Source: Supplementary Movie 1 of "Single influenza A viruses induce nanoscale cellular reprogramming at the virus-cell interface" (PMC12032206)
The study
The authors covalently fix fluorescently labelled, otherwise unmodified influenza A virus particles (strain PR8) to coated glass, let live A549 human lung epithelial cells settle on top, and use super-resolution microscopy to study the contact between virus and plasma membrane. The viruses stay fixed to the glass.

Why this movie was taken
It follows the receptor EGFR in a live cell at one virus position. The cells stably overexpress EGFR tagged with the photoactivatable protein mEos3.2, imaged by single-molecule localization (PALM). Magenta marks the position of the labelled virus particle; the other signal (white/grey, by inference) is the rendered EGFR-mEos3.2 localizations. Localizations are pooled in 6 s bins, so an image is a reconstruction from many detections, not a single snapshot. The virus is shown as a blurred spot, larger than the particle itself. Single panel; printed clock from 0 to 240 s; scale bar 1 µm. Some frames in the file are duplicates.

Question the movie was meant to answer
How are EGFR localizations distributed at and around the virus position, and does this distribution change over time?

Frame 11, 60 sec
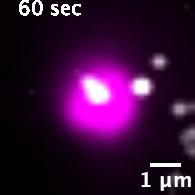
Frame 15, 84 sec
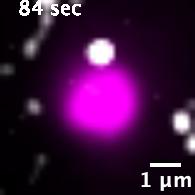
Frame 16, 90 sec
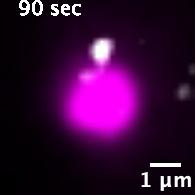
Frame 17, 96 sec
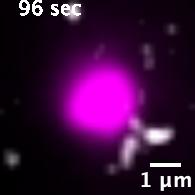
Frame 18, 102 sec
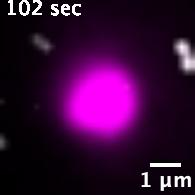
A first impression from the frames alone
EGFR returns repeatedly to one spot at a constant offset from the virus centre. Seen: the strong or clear groups at 60, 132, 150 and 168 s, and the faint trace at 84 s, overlap in nearly the same place, within roughly 0.2-0.3 µm. The 54 s point and the 198 s patch lie a little further off on the same side. The notes measured distance from the centre and called these visits shifting, but their shared direction makes them look like one recurrent site. Inference: the true particle, or the part of the contact that holds receptors, may sit here, with the saturated, asymmetric virus blob or a channel offset displacing its apparent centre. Alternatives are a nanodomain beside the virus, one mEos3.2 molecule returning from a dark state, or chance. The empty bins between visits would fit repeated weak sialic acid captures, which is known influenza binding behaviour, but capture is not shown.

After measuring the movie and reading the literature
Receptor "returns" beside virus fit chance overlap
In one movie, four groups of EGFR receptor signals appear at nearly the same spot beside a glass-fixed influenza virus, but random placement gives almost as much overlap, three spots away from the virus repeat as often, and the test is too weak to rule out a modest real site.

Does EGFR keep returning to one place beside an immobilized influenza virus, or merely appear here and there? The decisive tests need raw localizations, an unsaturated virus image, channel registration and sialidase-treated cells. None is available, so this report rests on rendered movies of two viruses.

The basic sighting is real for one virus. In the green channel, where magenta does not interfere, EGFR groups at 60, 132, 150 and 168 s sit 0.36-0.46 µm up and left of the apparent centre, with 0.13 µm rms scatter and overlapping rendered spots. The 84 s trace is close to background; the 54 and 198 s signals are displaced.

These are 4 of 13 groups within 0.9 µm. The others, including groups at 24, 30, 120, 138, 192 and 228 s, lie at the centre, top and right. Random rotation or placement gives 2.6-2.8 visits within 0.15 µm against four observed (p=0.055-0.11), and no significant excess at other radii. A second detector gives p=0.82 at 0.20 µm and 0.097 at 0.25 µm. Three non-overlapping sites more than 1.2 µm from the virus recur as often at 0.15 µm, and 5 of 30 discs of similar density do too. Direction is not significant (p=0.20; about 0.08 with the second detector). Movie 2 shows no excess and no direction.

Against this reading, several p-values are borderline and power is poor: four planted visits are detected 14-31% of the time. Sites away from the virus could also be real membrane domains, so they show lack of virus specificity rather than chance. A modest patch is not excluded. It would have an ordinary explanation: unstimulated A549 cells carry EGFR clusters lasting on average at least 140 s (PMC7371231).

The idea that the true particle sits at this spot gains no support, as stricter thresholds move the blob centre away, but the blob is saturated and no registration step is described. One blinking molecule is unlikely over 18-72 s gaps (PMC7536177). Sialic acid capture is supported by the paper's averages (Fig. 2d), not resolved here.

The paper already reports recurrent transient clusters and reads them as exchange. Its Fig. S6 arrowheads mark the right-edge cluster at 156-174 s, not this spot. The fixed site is the only new element. It is unsupported, and chance overlap of sparse signals is most likely (about 70%).

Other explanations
1. A real receptor-holding patch or long-lived EGFR nanodomain, seen intermittently through sparse photoactivation. About 20%. For: borderline overlap at 0.15 µm; EGFR-mEos3 clusters in unstimulated A549 cells last on average at least 140 s (PMC7371231). Against: sites away from the virus recur as often; scatter is about three to five times the reported cluster Rg of 25-45 nm (Fig. S5), though rendering and centroiding add error.

2. The true particle lies at this spot, the blob centre being displaced by saturation or channel offset. About 4%. Against: raising the threshold from 60 to 250 moves the blob centre from (100.8,97.7) to (102.8,101.5), away from the spot. The blob is saturated and 1.5-3 µm wide, so the particle position is unknown. The Methods describe beads for calibrating single-emitter fitting and drift correction, with no two-colour registration step, so a shift is not excluded.

3. One mEos3.2 molecule returning from a dark state. About 3%. A single mEos3.2 gives on average 6.5 detections, median off-time 3 frames (PMC7536177); gaps here are 18-72 s and the molecule would have to stay put. Blinking can still build single 6 s groups.

4. Repeated sialic acid capture at a fixed site. About 3%. Sialidase reverses the average EGFR slowing (Fig. 2d), but no capture is resolved here; the paper's own simulation finds only a non-significant enrichment from that slowing (Fig. S8).

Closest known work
Nearest: PMC12032206 (source, opened): same data; recurrent transient EGFR clusters at the virus. Left as new would be only the fixed offset site, which is not supported.
PMC7371231 (opened, passages): same group; EGFR-mEos3 clusters in live unstimulated A549 cells, mean minimum lifetime 140 s by time-correlated PALM. It would make intermittent detection at one place ordinary; no immobilized virus.
PMC12032283 (opened, passages): companion paper, bat H18N11 and MHCII, time-binned sptPALM; some particles already carry clusters and new ones form later at the virus site. Different virus and receptor.
PMC7536177 (opened, passages): mEos3.2 blinking creates apparent clusters; calibration on immobile molecules, no virus.
PMC10170156 (opened, only the abstract passage obtained): EGFR transiently confined in nanodomains; no virus.
PMC11548882 (not opened, search abstract only): transient EGFR visits to PI(4,5)P2 nanodomains; no virus.

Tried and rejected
Duplicate frames as the source of repeats: only frames 2 and 47 match their predecessor, both nearly empty. 
Two detectors (local maxima, blob centroids) and two nulls (rotation, random placement) all reported, including those near significance. 
Pixel overlap: up to 6 visits in the virus zone at (x116,y98), on the right, against 5 at the reported site and 8 outside. 
A first comparison with 66 discs was dropped because those discs partly included the virus zone and overlapped each other; a check replaces it with non-overlapping sites beyond 1.2 µm and discs separate from the virus disc. For Movie 2 no separate disc matched its density of 25 groups, so that comparison failed. 
Four virus-centre estimates for the angle test, and a planted-site power test. 
Site signal against the rest of the field: r=0.10, so visits are not simply busy bins. 
The raw data on Zenodo named in the paper could not be reached.

